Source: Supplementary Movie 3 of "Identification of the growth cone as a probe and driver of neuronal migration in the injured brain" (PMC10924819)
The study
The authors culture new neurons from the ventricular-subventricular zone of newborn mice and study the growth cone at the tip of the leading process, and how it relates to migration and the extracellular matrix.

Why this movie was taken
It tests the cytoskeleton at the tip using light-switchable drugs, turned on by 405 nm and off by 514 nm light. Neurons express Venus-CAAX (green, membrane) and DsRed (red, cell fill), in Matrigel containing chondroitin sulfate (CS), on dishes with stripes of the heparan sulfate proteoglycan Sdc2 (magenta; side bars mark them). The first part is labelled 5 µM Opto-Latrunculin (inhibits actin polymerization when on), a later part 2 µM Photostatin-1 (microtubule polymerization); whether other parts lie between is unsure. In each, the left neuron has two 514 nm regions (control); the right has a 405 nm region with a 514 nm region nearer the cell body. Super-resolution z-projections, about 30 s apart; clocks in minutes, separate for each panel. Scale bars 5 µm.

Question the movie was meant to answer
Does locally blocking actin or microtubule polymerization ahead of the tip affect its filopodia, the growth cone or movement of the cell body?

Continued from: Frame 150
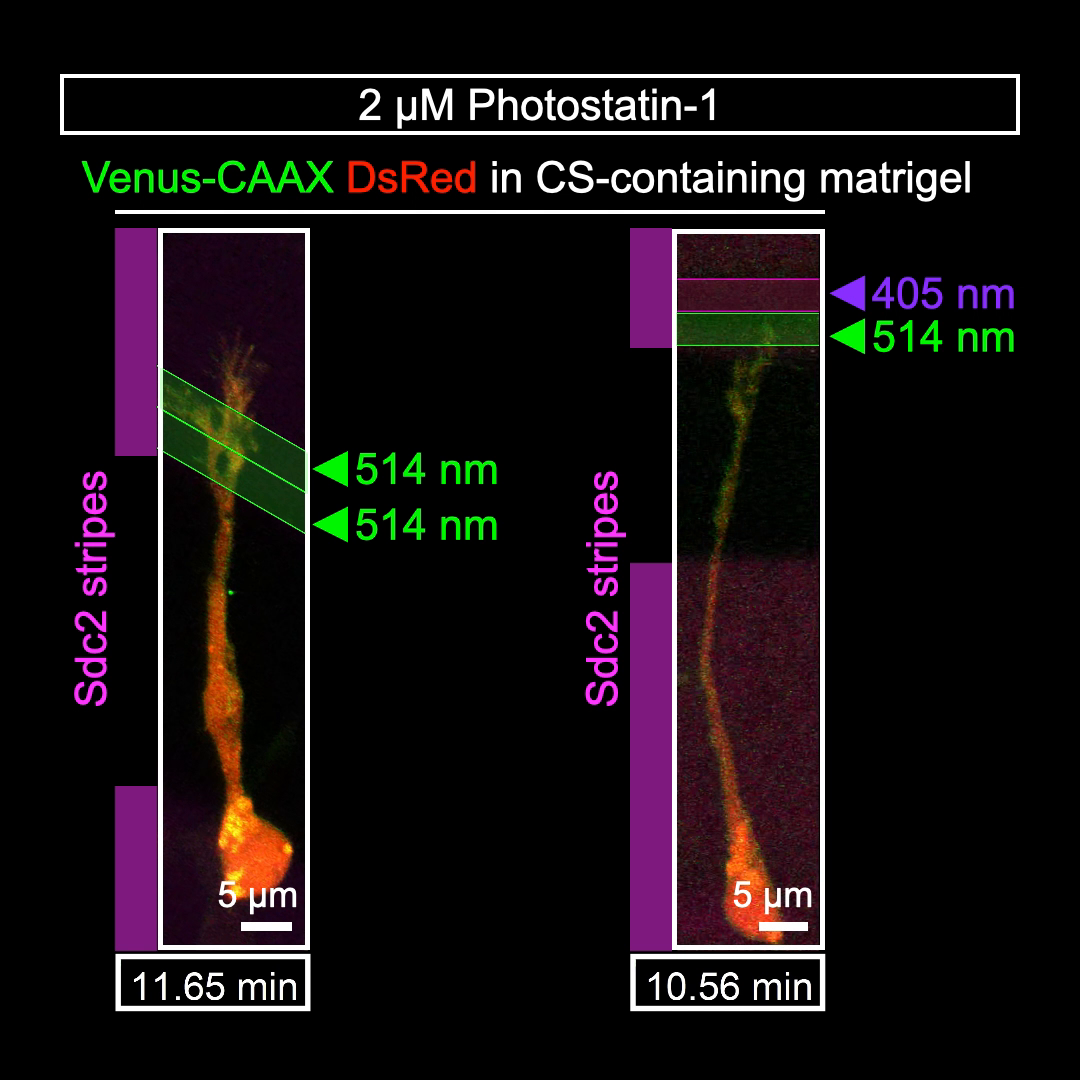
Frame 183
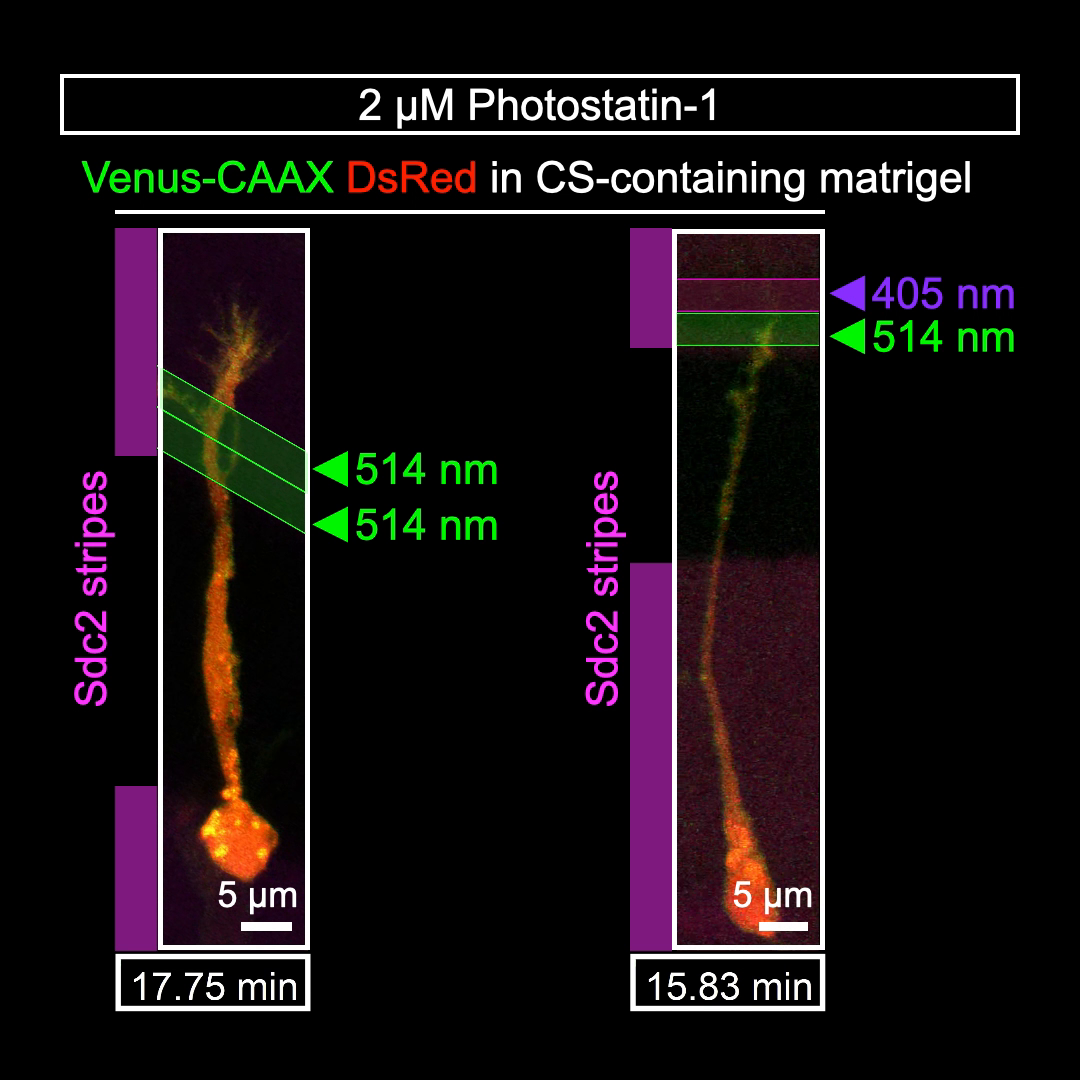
The treated neuron now meets the active drug: its filopodia enter the 405 nm zone for the first time. The prong that had been pushing ahead takes over as a slender tip inside the 514 nm zone, while the other prong shrinks back. From about 11.5 min faint filopodia cross the 405 nm boundary, and at 15.35 min one spans most or all of that zone. Exposure to activated Photostatin-1 does not stop a filopodium from extending at once, as expected if actin drives it. The soma hardly moves.

The control neuron is still loading its leading process rather than making a full migration step. Its growth cone gains roughly 4 µm over the Sdc2 stripe and re-forms a filopodial fan beyond both 514 nm zones. Behind it, the discrete swelling spreads into a long, ruffled dilation, so cytoplasm is probably being redistributed forward. The soma rounds up by 14.98 min, its rear rising only about 2 µm, and then shifts into line with the process by 17.75 min. In that last minute, Venus-CAAX-rich patches scatter around the soma, while a few enter the narrow neck ahead. This fits mobile endomembrane better than fixed folds, but the scatter weakens my suggestion of an organelle cluster leading the nucleus.

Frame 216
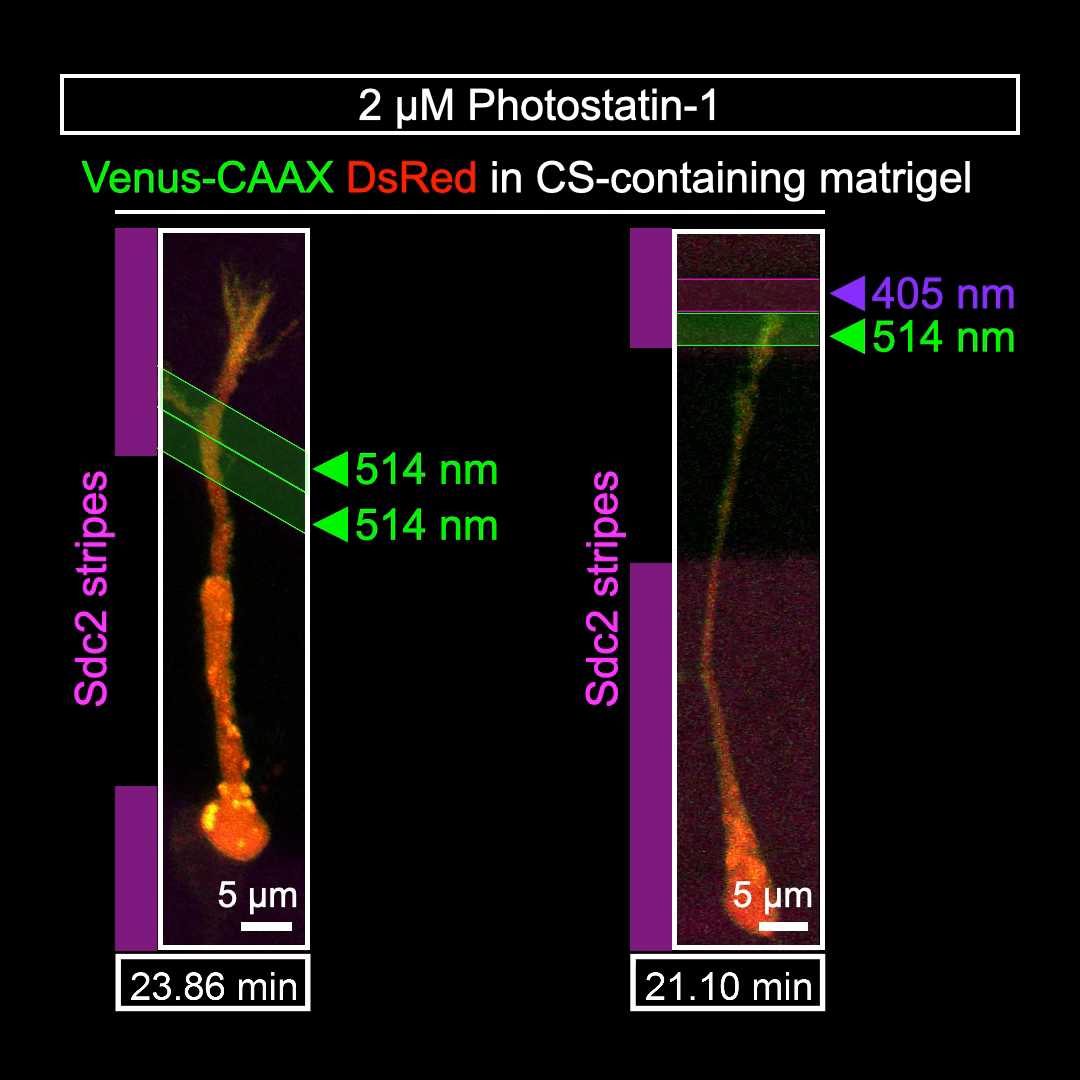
The treated neuron's tip fails to hold the ground its filopodia had entered. Filopodia persist in the near part of the 405 nm zone until 18.71 min, then disappear from it by 19.19 min, and the denser tip behind them thickens in the 514 nm zone with its front at the 405 nm boundary. The filopodia entered the drug zone but were not consolidated there, which fits a need for microtubules to follow and stabilize them. Spontaneous turnover remains possible, and the cone body stayed in the drug-off zone. Its soma stays parked.

The control neuron is moving more of its contents into the leading process, with only a small advance of its cell body. The narrow neck ahead of the soma fills with DsRed and widens, joining soma and dilation into a thicker column that ends in a blunt front. The soma shrinks, becomes ragged at the rear and shifts about 2 µm forward, mostly between 19.97 and 21.08 min, then rounds up. Rear contraction probably squeezes cytoplasm forward; without a nuclear marker, the nucleus could lie in either compartment. Venus-CAAX-rich patches regather at the process base, reviving the possibility of organelles concentrating ahead of the soma. The growth cone advances about 3 µm farther over Sdc2, probably maintaining a grip.

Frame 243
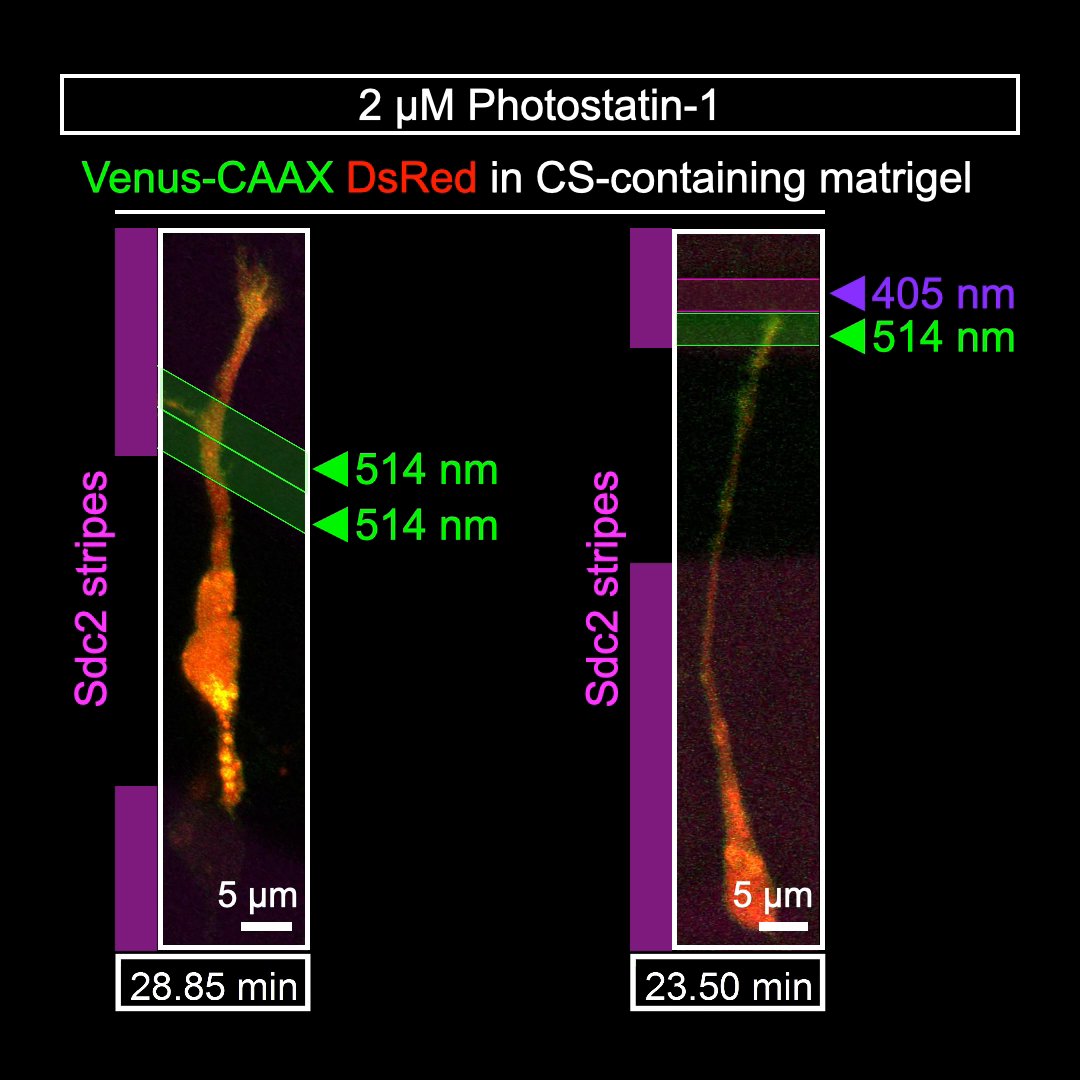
The control neuron now makes its main migration step: the bulk of its cell body squeezes through the neck and into the dilation already waiting ahead, about 17 µm forward and off the rear Sdc2 stripe. A bulge emerges ahead of the Venus-CAAX-rich collar by about 26 min, the rear lobe has largely emptied by about 27 min, and a new soma bulge then forms in the dilation. The dilation's front barely moves, so the body fills prepared space. This sequence suggests the nucleus had stayed in the rear lobe and was pushed through, probably by rear actomyosin contraction. The Venus-CAAX-rich patches end up behind the soma in a beaded trailing process, which argues against organelles leading the nucleus and favours surplus membrane gathered at a constriction. The growth cone creeps about 2 µm farther while its fan narrows, plausibly holding the anchor.

The other neuron's tip remains blunt at the 405 nm boundary, and its soma rear shifts by less than 1 µm before its recording ends, with the clock stopped at 23.50 min. Yet DsRed-filled cytoplasm begins to load its proximal process, where the signal rises by well over half. This recalls the control's loading before its step, so the treated cell may be delayed or resting rather than unable to move.

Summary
Newborn neurons migrate in steps: actin-based filopodia explore and probably grip the matrix, then the cell body moves up behind a slowly advancing or nearly stationary growth cone. In the Opto-Latrunculin part, the control neuron kept a broad filopodial fan while its soma travelled about 14 µm by 15.80 min, paused, then took a shorter step from 17.39 min. The treated neuron's filopodia repeatedly crossed part of the 514 nm zone and withdrew without detectably entering the 405 nm zone; its cone gained no ground and its soma stayed parked through 20.18 min. In the Photostatin-1 part, the control's cone crossed the gap and settled on the next Sdc2 stripe by about 11.65 min. Cytoplasm then filled a dilation ahead of the soma, and the cell body squeezed into it between about 25 and 28.85 min. The treated neuron's filopodia entered the 405 nm zone from about 11.5 min, spanned most of it at 15.35 min, and were gone by 19.19 min, leaving a blunt tip at the boundary. Its soma was parked at 23.50 min, although cytoplasm had begun to fill its process. Rear actomyosin contraction probably drives the somal steps; in olfactory interneurons, leading-process extension raises membrane tension that activates myosin II at the rear (PMC11790904), so a tip that cannot advance could leave the soma behind.

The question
Partly. Filopodia persisted under both drugs, but neither treated cell established a lasting protrusion in its 405 nm zone: with Opto-Latrunculin none was seen to enter, and with Photostatin-1 filopodia entered but did not stay. This is consistent with actin being needed to extend filopodia and microtubules to consolidate them. In both parts the control soma moved and the treated soma did not (Opto-Latrunculin 15.80 against 17.98 min; Photostatin-1 28.85 against 23.50 min). Causation is not shown: there is one cell per condition, cone bodies stayed outside the 405 nm zones, and the cells began with different shapes. The controls here received no 405 nm light, so this movie alone does not exclude phototoxicity. The Photostatin-1 recording ended before its control's main step, with the treated cell loading its process; a neuron on Sdc2 stripes with no drug labelled in Supplementary Movie 2 also kept its soma nearly still for about 18 min before stepping. A long rest therefore remains possible.

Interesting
First, the Photostatin-1 treated neuron's filopodia crossed into the drug zone and lasted several minutes before withdrawing, while its thicker tip stopped at the boundary. Filopodia may lead without microtubules but need them to become a lasting tip. I am fairly sure of the sequence, but not of the cause, since filopodia also turn over spontaneously. A microtubule plus-end marker, and 405 nm light without drug, would test it.

Second, the Opto-Latrunculin control's leading process bent as its soma advanced (about 18–20 min). Slack suggests pushing from the rear contributes alongside pulling. Confidence is moderate, since the gel could also deflect the shaft. Laser-cutting the process mid-step, or locally inhibiting myosin II at the rear, would separate the two.

Third, the Photostatin-1 control loaded a dilation for over ten minutes before its soma passed through a narrow neck, and Venus-CAAX-rich patches ended in a beaded trailing process. The neck may be a barrier to the nucleus, with cytoplasm moving first and surplus membrane left behind. I am fairly sure of the sequence, but not of where the nucleus was or what the patches are. Nuclear, centrosome and endomembrane markers with a myosin reporter would test it.

